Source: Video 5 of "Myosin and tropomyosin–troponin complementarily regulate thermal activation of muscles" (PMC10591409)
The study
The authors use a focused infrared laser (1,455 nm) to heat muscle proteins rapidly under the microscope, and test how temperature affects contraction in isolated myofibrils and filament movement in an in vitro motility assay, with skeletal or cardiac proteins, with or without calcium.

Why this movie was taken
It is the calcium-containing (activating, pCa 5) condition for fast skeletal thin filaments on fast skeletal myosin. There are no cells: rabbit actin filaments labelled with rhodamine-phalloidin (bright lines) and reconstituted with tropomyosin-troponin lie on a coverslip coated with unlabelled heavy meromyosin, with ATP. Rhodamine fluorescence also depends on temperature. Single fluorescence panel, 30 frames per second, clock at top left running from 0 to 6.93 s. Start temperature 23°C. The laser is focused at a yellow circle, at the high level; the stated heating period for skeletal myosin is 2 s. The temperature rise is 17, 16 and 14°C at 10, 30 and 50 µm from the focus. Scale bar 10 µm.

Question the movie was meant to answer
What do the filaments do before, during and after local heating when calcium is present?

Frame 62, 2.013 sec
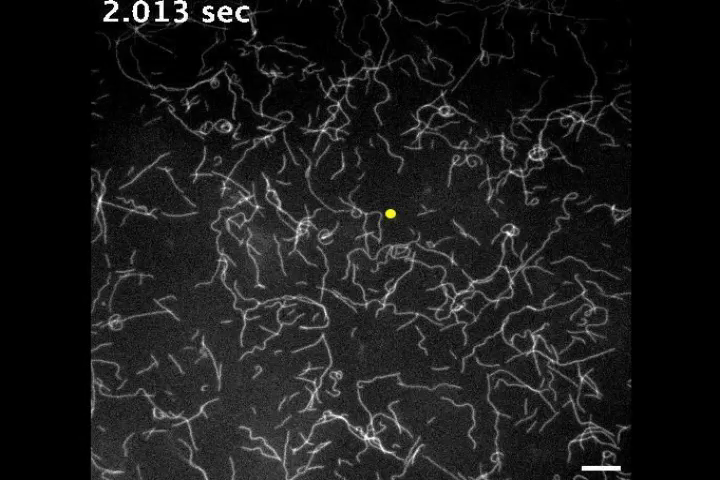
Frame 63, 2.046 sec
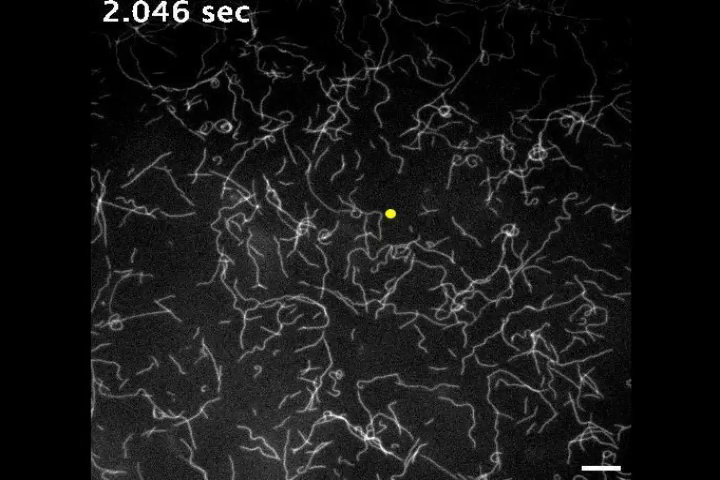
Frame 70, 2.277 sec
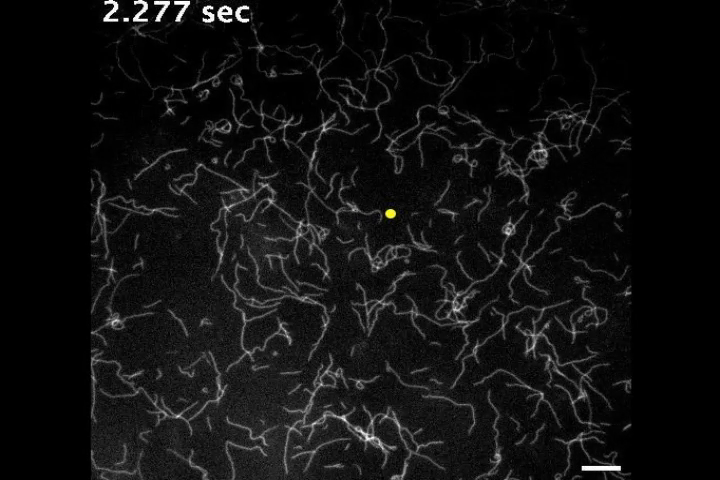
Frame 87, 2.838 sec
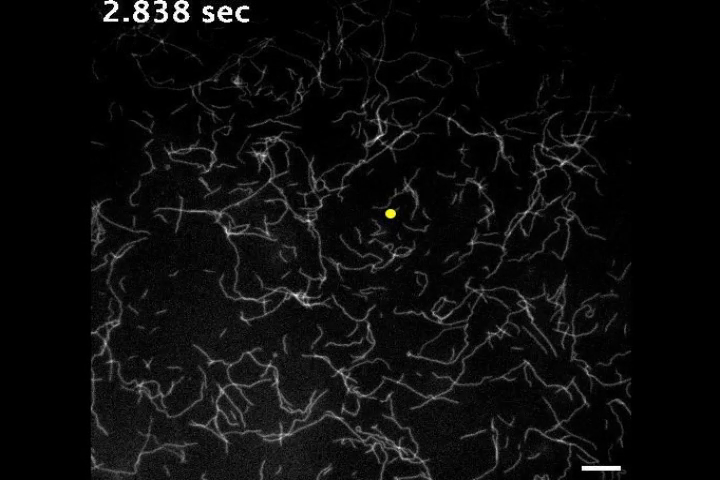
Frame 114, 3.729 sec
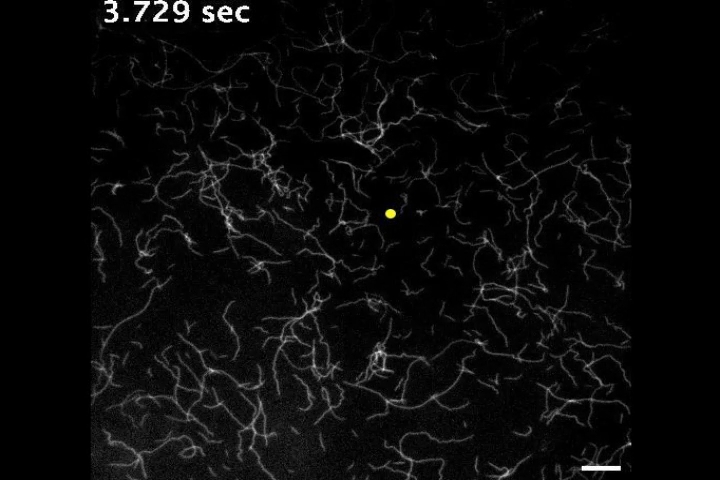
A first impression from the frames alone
Sliding speeds up to its plateau much faster than it slows down again. Seen and measured in the notes: after the circle appears, speed goes from about 6 to about 15 µm/s by 2.046 s and to about 20 µm/s by roughly 2.15 s, then stays near 19–21 µm/s. After the circle goes, speed is 12–13 µm/s in the first full step, 8–9 µm/s by 4.356 s, about 7 µm/s by 5.247 s and 6.5–7 µm/s by 6.138 s. Established: if heat flow is linear and 2 s is nearly steady state, warming and cooling should mirror each other, and with an Arrhenius-like speed log(speed) should follow the same course. On a log scale about three quarters of the rise is done after roughly 0.07 s of heating, but only about 40% of the fall in the first full cooling step and about 70% after 0.4 s. Inference: either speed saturates in the last few degrees and hides a slow final warming, or something besides temperature (lingering thin-filament activation, changed head attachment) keeps filaments fast for a while. Residual warmth alone explains the slow tail but not the flat hot plateau. Single-step speeds carry large errors.

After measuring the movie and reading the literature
Fast speed-up, slower slow-down, explained by temperature saturation
In the one movie with calcium, muscle filaments reach full sliding speed sooner after heating starts than they lose it after heating stops, which is accounted for by speed depending strongly on temperature when cool and hardly at all when hot, with no need for filaments to stay switched on after cooling.

First, what could not be tested: the set holds one calcium movie, no unregulated actin and no second laser power with calcium. Everything below about calcium rests on that movie.

In it, the observation is right. Filaments go from 5.7±0.2 µm/s to 17.1±1.3 in the first full heated frame step and stay at 18-19. After the laser stops, speed is 15.5, 12.1 and 10.3 in successive steps, 9.5 at about 0.35 s and 7.0 at about 1.1 s. On a log scale the rise is 94% done in the first full heated step; the fall is half done after about 0.1 s and 78% after about 0.75 s. All 15 filaments followed across onset sped up, and all 6 followed through cooling were still faster at 0.17-0.5 s than at 1-2 s. Replaying slow frames at up to four times speed gives the expected values, so the plateau is not a tracking limit.

The first reader offered two causes: speed saturates near the top, or something keeps filaments active after cooling. Saturation is enough. The paper's pCa 5 table rises from 7.2 µm/s at 23°C to 18.1 at 31°C, then only to 23-24 at 38-40°C (Fig. 2 C). Early warming therefore delivers most of the acceleration, and a few degrees of leftover warmth keep filaments visibly fast. Letting the temperature course float, but forcing warming and cooling to mirror each other, that table fits the whole movie (chi2 12.8, 22 bins), while a straight Arrhenius law does not (71.4). The course measured in V2, at the same power, gives 16.7 against 86.1. Added persistence after cooling worsens the fit from 0.05 s upward.

Several results go against a simple story. Thermometers from the medium- and low-power movies do not transfer (chi2 120.6 and 82.8), and V3's favours the straight law (93.2). V5's own brightness is black-clipped and unusable. A speed scale of about 0.85 is needed. At pCa 9 the asymmetry is reversed in both high-power movies, as a steep curve predicts, but V6 is not memory-free: speed is higher on cooling than on warming at comparable brightness (4.1 against 1.5 µm/s). I therefore claim no memory only for pCa 5, and only within about 0.05 s.

The paper does not describe the transient in what I read, and measured heated speed only after 1 s, but its own table contains the cause. The observation is real; its explanation is ordinary.

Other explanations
1. Lingering thin-filament activation or changed head attachment after cooling at pCa 5. For: speed stays above baseline for about 1 s. In V6 (cardiac filaments, pCa 9) speed at normalised heat 0.3-0.5 on cooling is 4.1±0.5, higher than 1.5±0.4 at 0.5-0.75 on warming (4.8 against 2.2 in mobile filaments), so path dependence exists in this assay; much of it is slow onset on warming. Against, in V5: a lag of 0.05 s or more worsens the fit. About 0.06.
2. Straight Arrhenius speed plus lag. Best chi2 63.7 with a 0.1 s lag and the V2 course. About 0.01.
3. Residual warmth alone, no saturation. It explains the tail but not the plateau: 71.4 even with free symmetric temperature course. About 0.01.
4. Tracking or display artefact. Against: replay test linear to 27 µm/s; the authors' manual tracking shows the same flattening. About 0.01.
5. Warming physically faster than cooling. For: V3 and V4 courses transfer badly. Against: one mirror function fits V2 brightness in both directions to 0.5%, and V4 to 0.3%. About 0.03.

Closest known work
Nearest, opened: PMC10591409 (source). Same: proteins, heating, saturating pCa 5 v(T). Left as new: only the transient asymmetry in time, which follows from that curve.
PMC7179743 (same group's review, matched passages read): thermal activation of thin filaments and reversible shortening under infrared heating; no pCa 5 speed kinetics in those passages.
PMC3662761 (not opened; abstract opening): temperature dependence of myosin-5b sliding; other motor, no jump.
PMC10630095 (commentary) unavailable. Ishii 2019a and Oyama 2020 not read. Searches returned no paper on onset-offset asymmetry of sliding after a temperature jump.

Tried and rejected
V5's own brightness as thermometer: degenerate fit (slow tau at its bound), loop discarded. First tracker had a negative bias of about 1.5 µm/s for immobile filaments, corrected in a check. Thermometers from V3 and V4 do not transfer to V5. Table S1 overshoots absolute pCa 9 speeds in V2, V3 and V6. I first read V2 and V6 together as support for a memory-free speed; the matched-brightness test in a check contradicts that for V6, so that support is withdrawn.

